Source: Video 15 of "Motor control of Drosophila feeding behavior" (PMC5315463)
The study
The authors describe the muscles and motoneurons of the adult Drosophila proboscis, the feeding organ, whose parts include the rostrum, haustellum and labella. They use Gal4 lines to switch selected neurons on or off in living flies and film what the proboscis does.

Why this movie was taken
It is part of an activation screen. The VT020958-Gal4 line, which includes proboscis motoneurons, drives TrpA1, a heat-activated cation channel. 22°C is the control temperature and 29°C the activation temperature, so the fly is its own control. Adult flies (2-10 days old) were mounted on a glass coverslip in a temperature-controlled chamber. This is ordinary colour video with no fluorescent marker; the caption mentions no sugar stimulus. After a title card, single-view clips follow in order: front view at 22°C, at the transition to 29°C, and at 22°C; then side view at 22°C, 29°C and 22°C. Temperature is printed in the frame. Recording was at 25 or 50 frames/s; playback speed and scale are not given, and no clock is visible in the frames supplied.

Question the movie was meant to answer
Does activating these neurons change the posture of the proboscis or any of its parts, and does any change depend on temperature?

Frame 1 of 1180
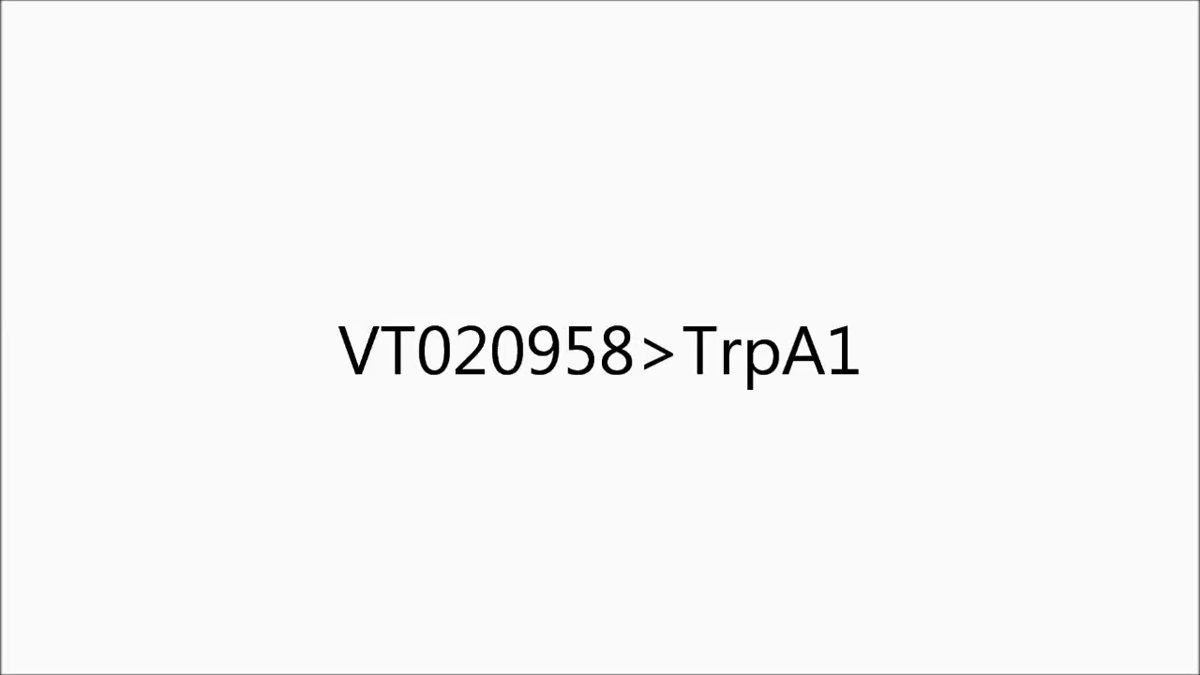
The system is the adult fly's proboscis, a jointed feeding organ made of the rostrum next to the head, the haustellum beyond it, and the paired labella at the tip. At rest it is folded under the head. From other work, sugar detected by taste neurons normally engages circuits in the subesophageal zone, whose motoneurons drive a small set of muscles: some swing the rostrum out, some unfold the haustellum, and others extend or spread the labella, while antagonists retract the parts. Because few motoneurons serve each muscle, forcing one group to fire can reveal which joint it controls.

Here VT020958-Gal4 places TrpA1 in its neurons. At 22°C the channel should be mostly closed; at 29°C it should open, let cations in and depolarise the cells, making them fire without any taste input. A posture that appears with warming and reverses on cooling would point to those neurons, although the line may also include cells other than motoneurons, and heat alone could affect behaviour.

The present state of the fly is unknown: this frame shows only the genotype, VT020958>TrpA1, with no animal or temperature. The baseline posture must come from the first 22°C clip.

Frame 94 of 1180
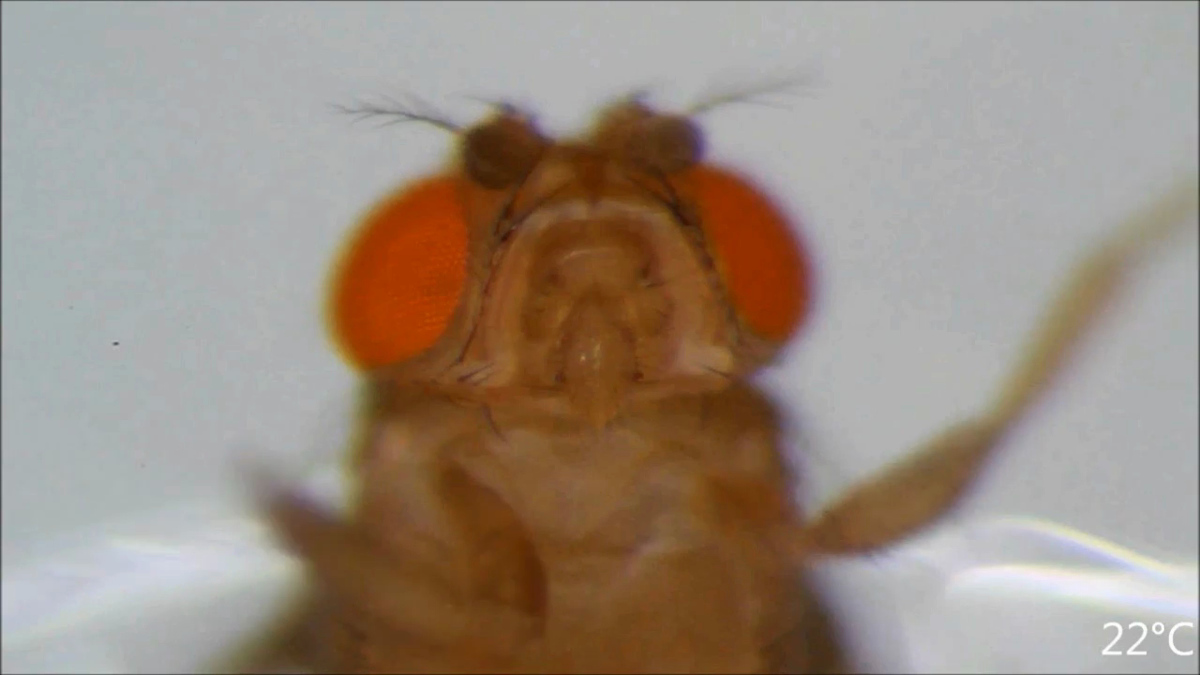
At 22°C the fly holds its proboscis retracted. The rostrum and haustellum are folded into the recess on the underside of the head, between the eyes, and only a small bristly tip reaches just past the rear margin of the head. The tapered midline structure at the back of this recess is probably the folded distal proboscis. It could be the closed labella, the outer plate of the haustellum, or both in line, but no soft inner labellar surface is on show. The parts sit roughly symmetrically about the midline, so neither side is obviously being pulled by one-sided muscle activity.

This fits TrpA1 being mostly closed and the VT020958 motoneurons not driving a visible extension. Rest need not mean silence, though: in this system retractor muscles and the elastic folding of the cuticle and joints probably both help keep the organ stowed. A single posture cannot separate these, or show whether the fly makes brief spontaneous movements. It does supply the baseline: extension, opening of the labella or a sideways shift on warming would each implicate different muscles.

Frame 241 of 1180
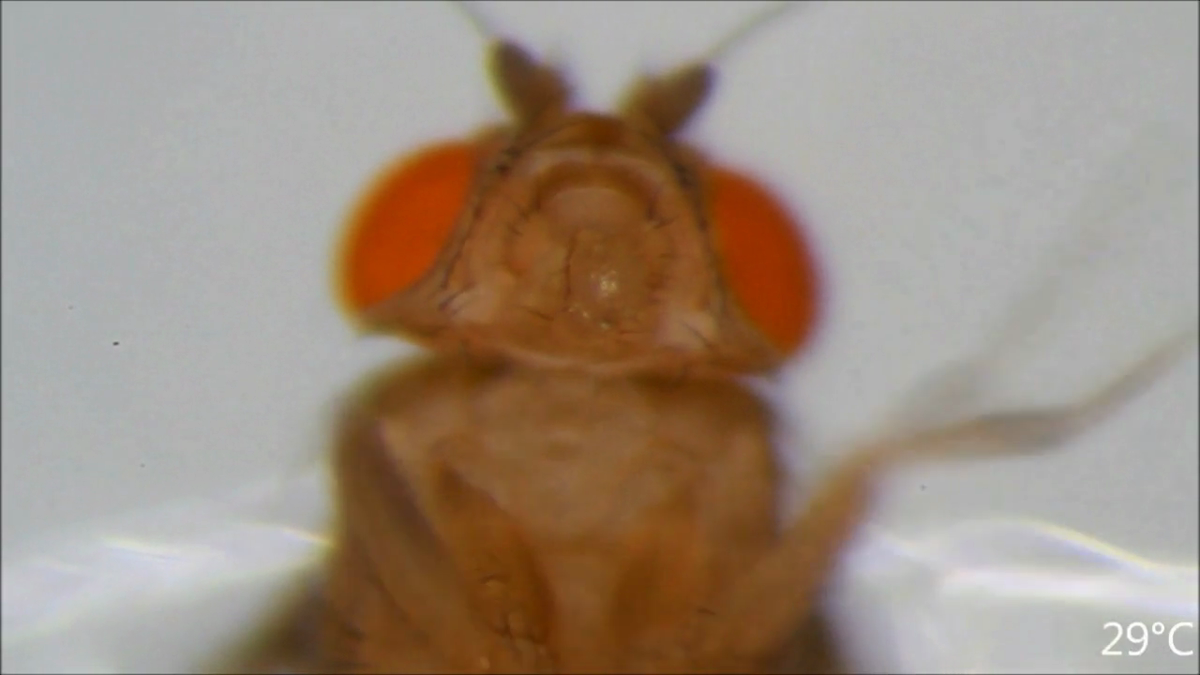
By the first 29°C frames the distal proboscis has changed posture without the whole organ extending. At 22°C it stayed stowed while the legs waved, its midline part tapered and centred. At 29°C that part is blunter and slightly broader, with a dark cleft to one side of it. Rostrum and haustellum remain tucked within the head.

This fits TrpA1 exciting motoneurons of a distal joint or the labella, perhaps shifting or partly opening the labella, rather than the rostrum protractors. The off-centre cleft hints at uneven pull on the two sides, but the frontal view cannot identify the muscle.

Head tilt is unlikely to be the whole cause, since the taper persisted when the head lifted and rolled at 22°C. The antennae are also more upright, so heat itself or other neurons may contribute. The clips are joined here, so response latency is unknown.

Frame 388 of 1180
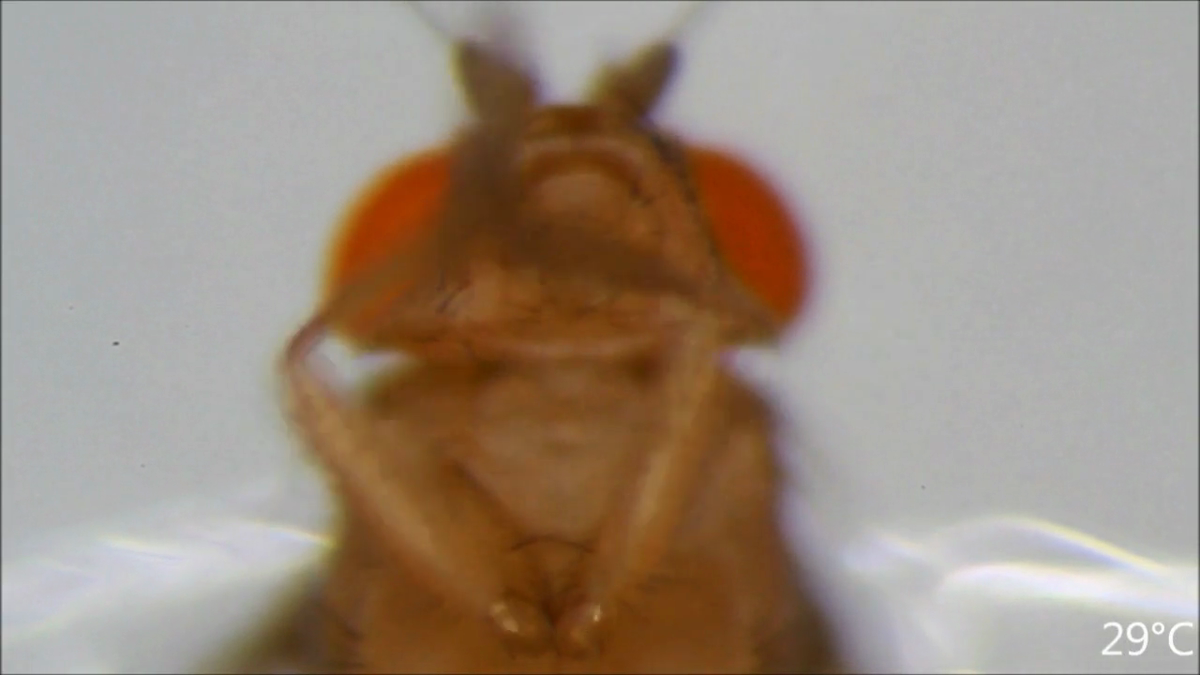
The VT020958 neurons appear to be holding the distal proboscis in its altered posture rather than producing a brief twitch. The blunt midline part and the cleft beside it persist at 29°C while the legs swing and then leave the head clear. Neither rostrum nor haustellum swings out. This fits steady firing through open TrpA1 channels and sustained muscle tension, though a joint that had shifted once and stayed there would look the same.

Late in the interval the fly raises both forelegs: their distal segments first come together in front of the face, then bend across it. This is probably leg rubbing or head grooming, though struggling against the mount is possible. Since the legs also moved at 22°C, their motion cannot be assigned to TrpA1. They now hide the mouthparts, so whether the posture still holds is unknown. The cooled clip will test reversibility.

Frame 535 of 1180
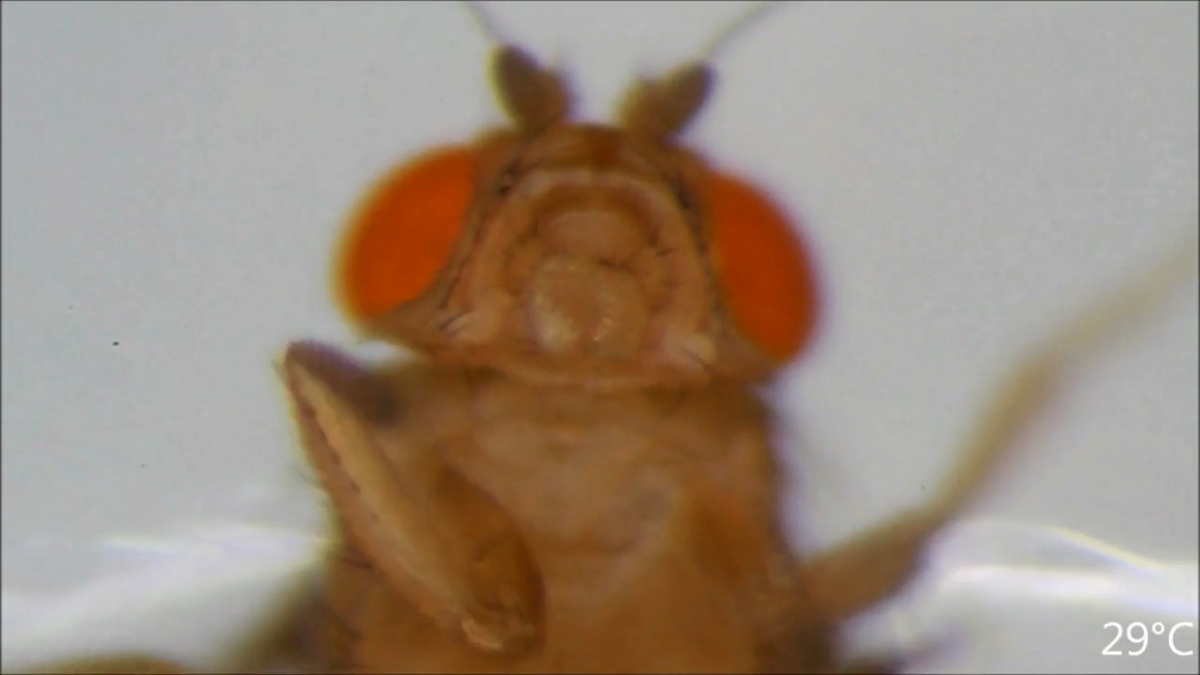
The fly grooms its head while the labella come into view. The forelegs sweep over the face, and the head repeatedly bows and turns from side to side beneath them before returning upright, so neck and leg motor circuits are working together. Whenever the legs clear the mouthparts, a broad, rounded, pale tip now sits in the recess, about one and a half times as wide as the tapered part at 22°C, while the rostrum and haustellum stay largely folded. As the head pitches, the tip is seen end-on as a disc or more lengthwise as a glistening lobe with a midline groove, but its width hardly changes. The two halves beside the groove and the wet shine suggest both labella are being shown with their soft inner surface.

This favours VT020958 motoneurons acting on labellar muscles, with TrpA1 displaying the tip without the extension that normally precedes feeding. Swinging the labella outward at their joint with the haustellum and parting the two lobes could both expose such a surface, and the muscle cannot be named from this view.

The tip broadened and became centred while the legs were hiding it, so grooming contact may have released a part that had caught to one side. That weakens the case for one-sided pull.

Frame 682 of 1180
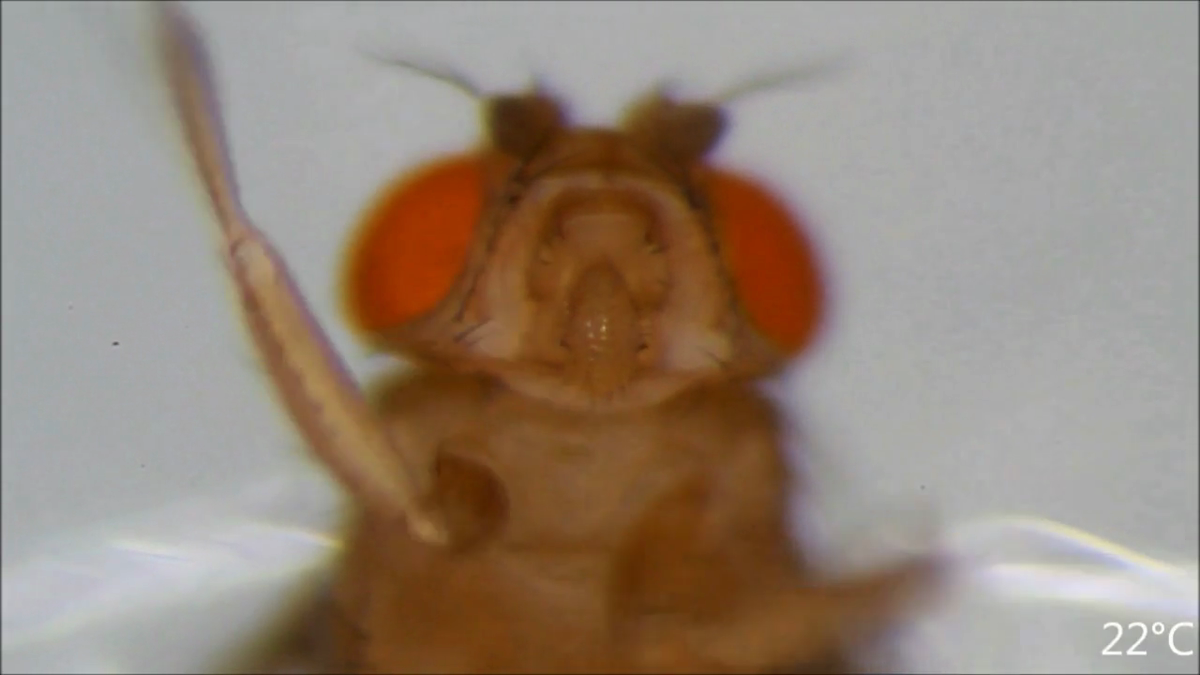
Cooling returns the distal proboscis to its resting posture, so the change is reversible. At 29°C the broad, pale tip stays in the mouth recess in every clear view while the forelegs swing and fold beside the head, without touching it. At 22°C the narrow, tapered midline part is back, and the rostrum and haustellum are still stowed. This fits TrpA1 channels closing and VT020958 motoneurons falling silent, letting the labellar muscles relax while elastic joints, antagonists or both refold the tip. The cut between clips hides how fast this happens.

The tip holds steady with no leg on it, so grooming contact is not needed to keep it out. However, the antennae also drop on cooling and head tilt shifts slightly, so heat or non-motor neurons in the line still need a driverless control at 29°C.

Whether the labella part, swing outward at their joint with the haustellum, or do both remains open. The side view should help.

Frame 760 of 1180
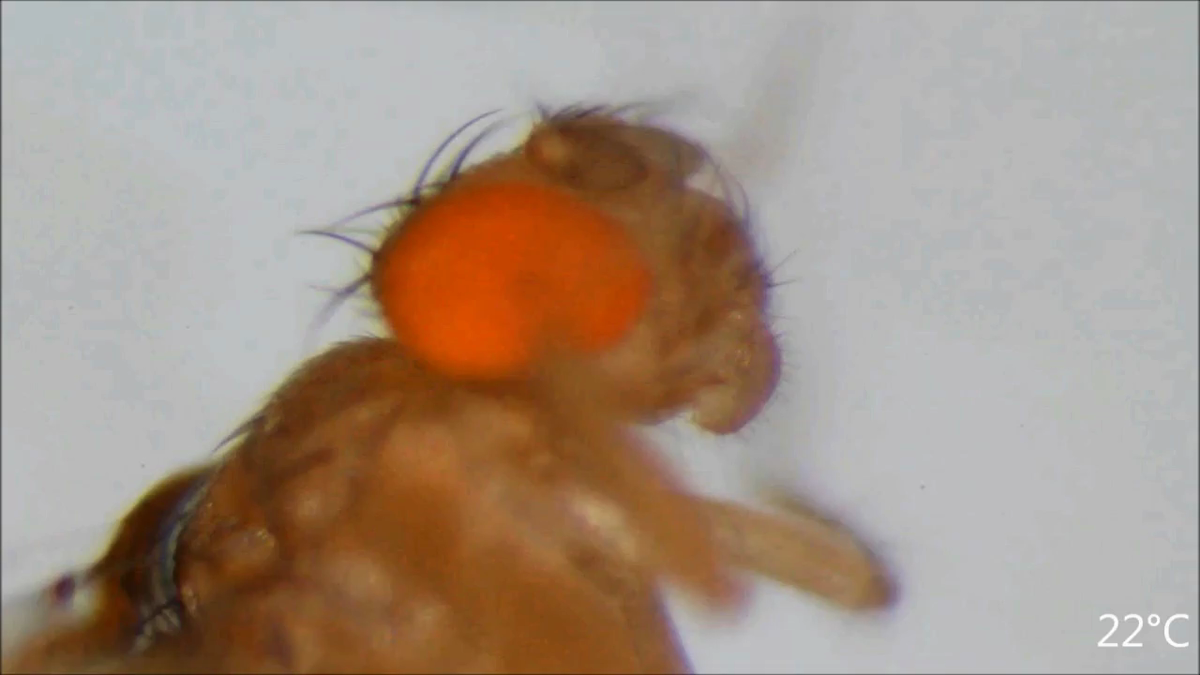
At 22°C the fly keeps the distal proboscis at rest while its legs keep working. Through the rest of the cooled frontal clip, the narrow, tapered midline part stays centred and the rostrum and haustellum stay stowed, although both forelegs swing and one passes beside the eye. Cooling has therefore not simply stilled the fly: leg motor circuits remain active while the tip stays folded, as expected if drive to the VT020958 motoneurons has fallen.

The side view, which may show the same or another fly, now gives a baseline in depth. A small, rounded, bristly lobe sits at the lower front edge of the head and curls back toward the thorax. It is probably the folded labella and haustellum tip, though a maxillary palp could contribute. This protrusion toward the camera was hidden in the frontal view.

On warming, labellar motion should alter this lobe, whereas rostrum protraction should carry it away from the head.

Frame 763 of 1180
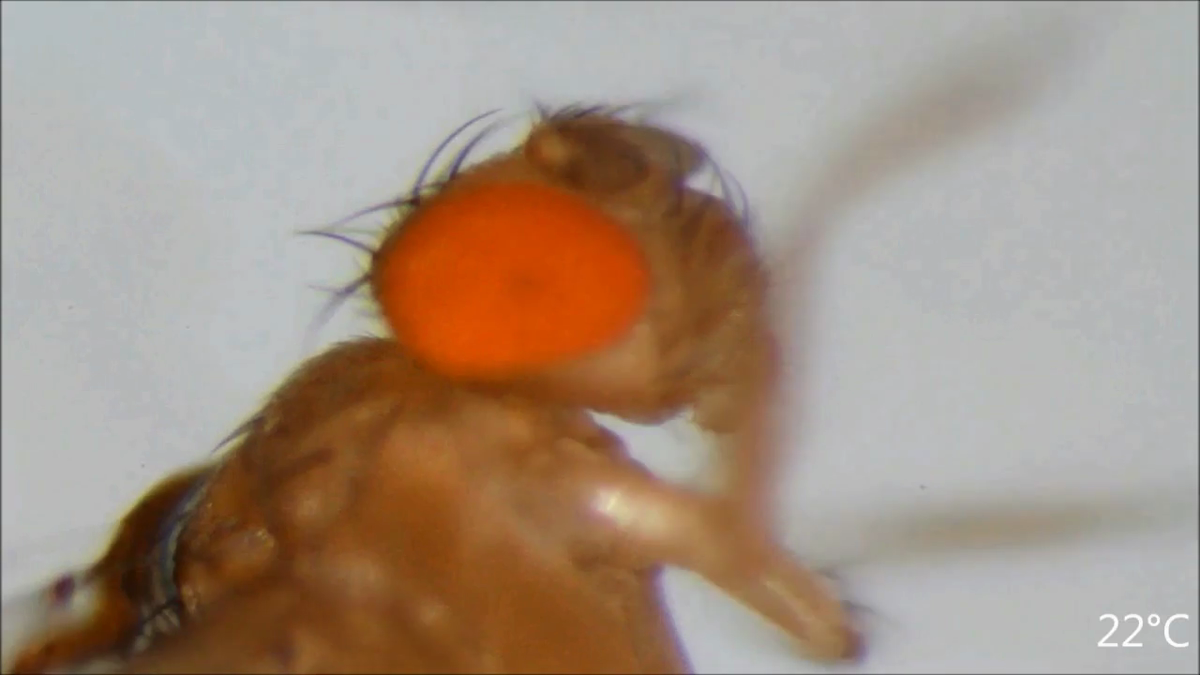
The proboscis shows no sign of moving at 22°C; the forelegs are what change. Within three frames one foreleg swings up in front of the face, fast enough to blur, while the other bends lower beside the thorax. The lower end of the bristly lobe stays in the same place at the front underside of the head, still curled back toward the thorax. The raised leg hides its front edge, so a small labellar movement there could be missed.

The head also keeps its position on the thorax, so leg motor circuits are driving vigorous movement without visibly recruiting the neck or proboscis muscles. This fits little TrpA1 drive to the VT020958 motoneurons at this temperature. It also gives a useful caution for the 29°C side view: a leg crossing the mouthparts can alter the lobe's apparent outline, so only a change that persists when the legs clear should count as proboscis movement.

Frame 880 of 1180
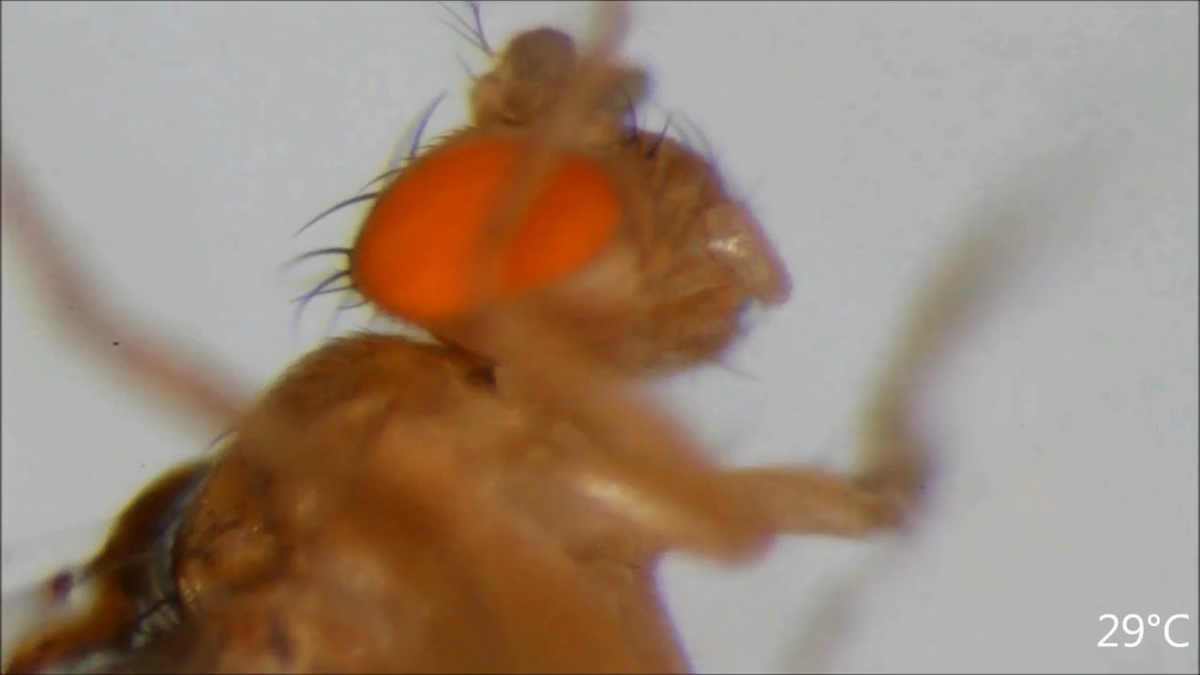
Warming moves the labella forward while the rostrum and haustellum stay largely folded. At 22°C, whenever the legs clear the head, the rounded distal lobe keeps curling back toward the thorax. In this first 29°C view, a pale, glistening lobe, probably the labella, points outward from the front of the mouth region. The VT020958 motoneurons therefore probably drive a labellar muscle through TrpA1, swinging the tip about its joint with the haustellum. Extension alone does not name the muscle: in flies with single motoneurons activated, the labellar extensor (muscle 6) swings the labella out, but driving the abductor (muscle 7), which opens the two lobes, also extends them (PMC7316511).

The head has also pitched up by about 20° on the neck. Pitch turns the head within the plane of this view, so it could redirect the lobe but hardly uncover a pale surface, and one clip cannot tie it to warming. The antennae are different: they stand erect relative to the head itself, which pitch cannot produce. Flies of three other driver lines, seen from the side at 29°C in the same study, keep their antennae down, so heat alone is a less likely cause than other neurons in this line.

The cut hides the order of these changes, and one view cannot show whether the posture lasts.

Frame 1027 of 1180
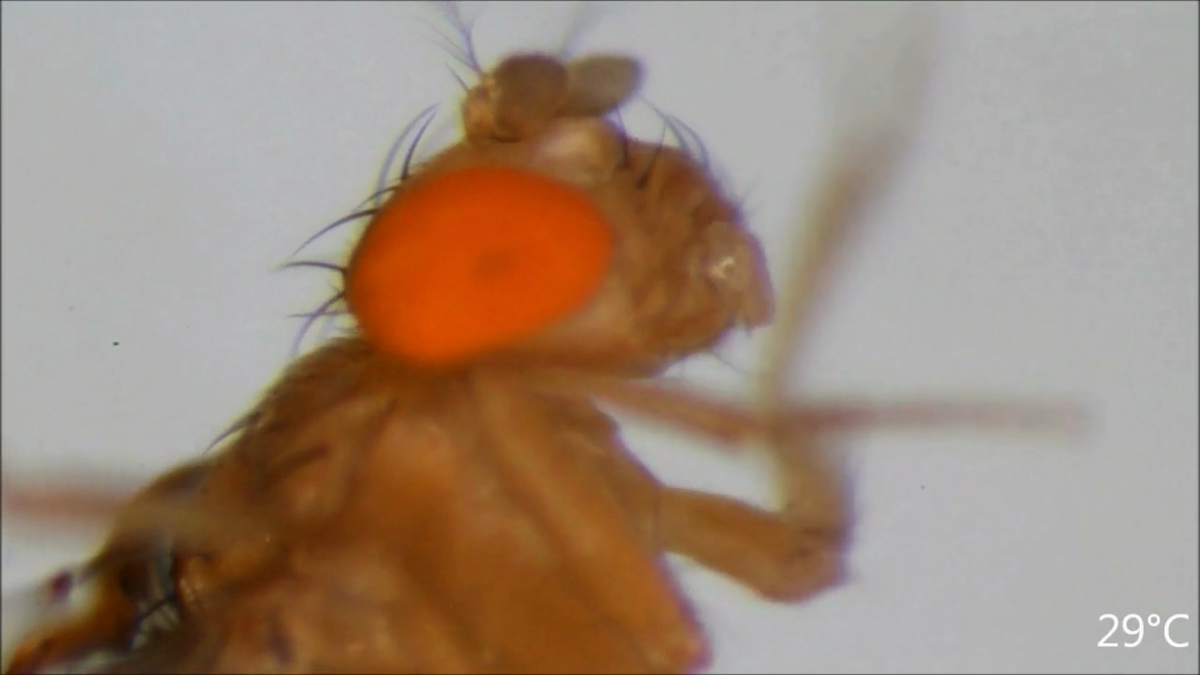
The labella hold their forward posture throughout this stretch at 29°C, so the VT020958 motoneurons are probably driving a sustained pull rather than a twitch or feeding rhythm. In every clear view the pale, glistening lobe projects from the front of the mouth region, and the rostrum and haustellum never swing out. The steady posture fits ongoing firing through open TrpA1 channels, with no visible fatigue, although low-level firing or a joint that stays put once moved could look the same.

The forelegs repeatedly swing, bend and straighten without the lobe following their motion, so leg contact is not needed to keep it out. Late on, the head settles lower against the thorax and the lobe travels with it, keeping nearly the same place relative to the eye. Its small change in angle is therefore probably head and body movement, not labellar retraction.

The antennae stay erect, so the wider response persists too. Cooling must show whether both reverse.

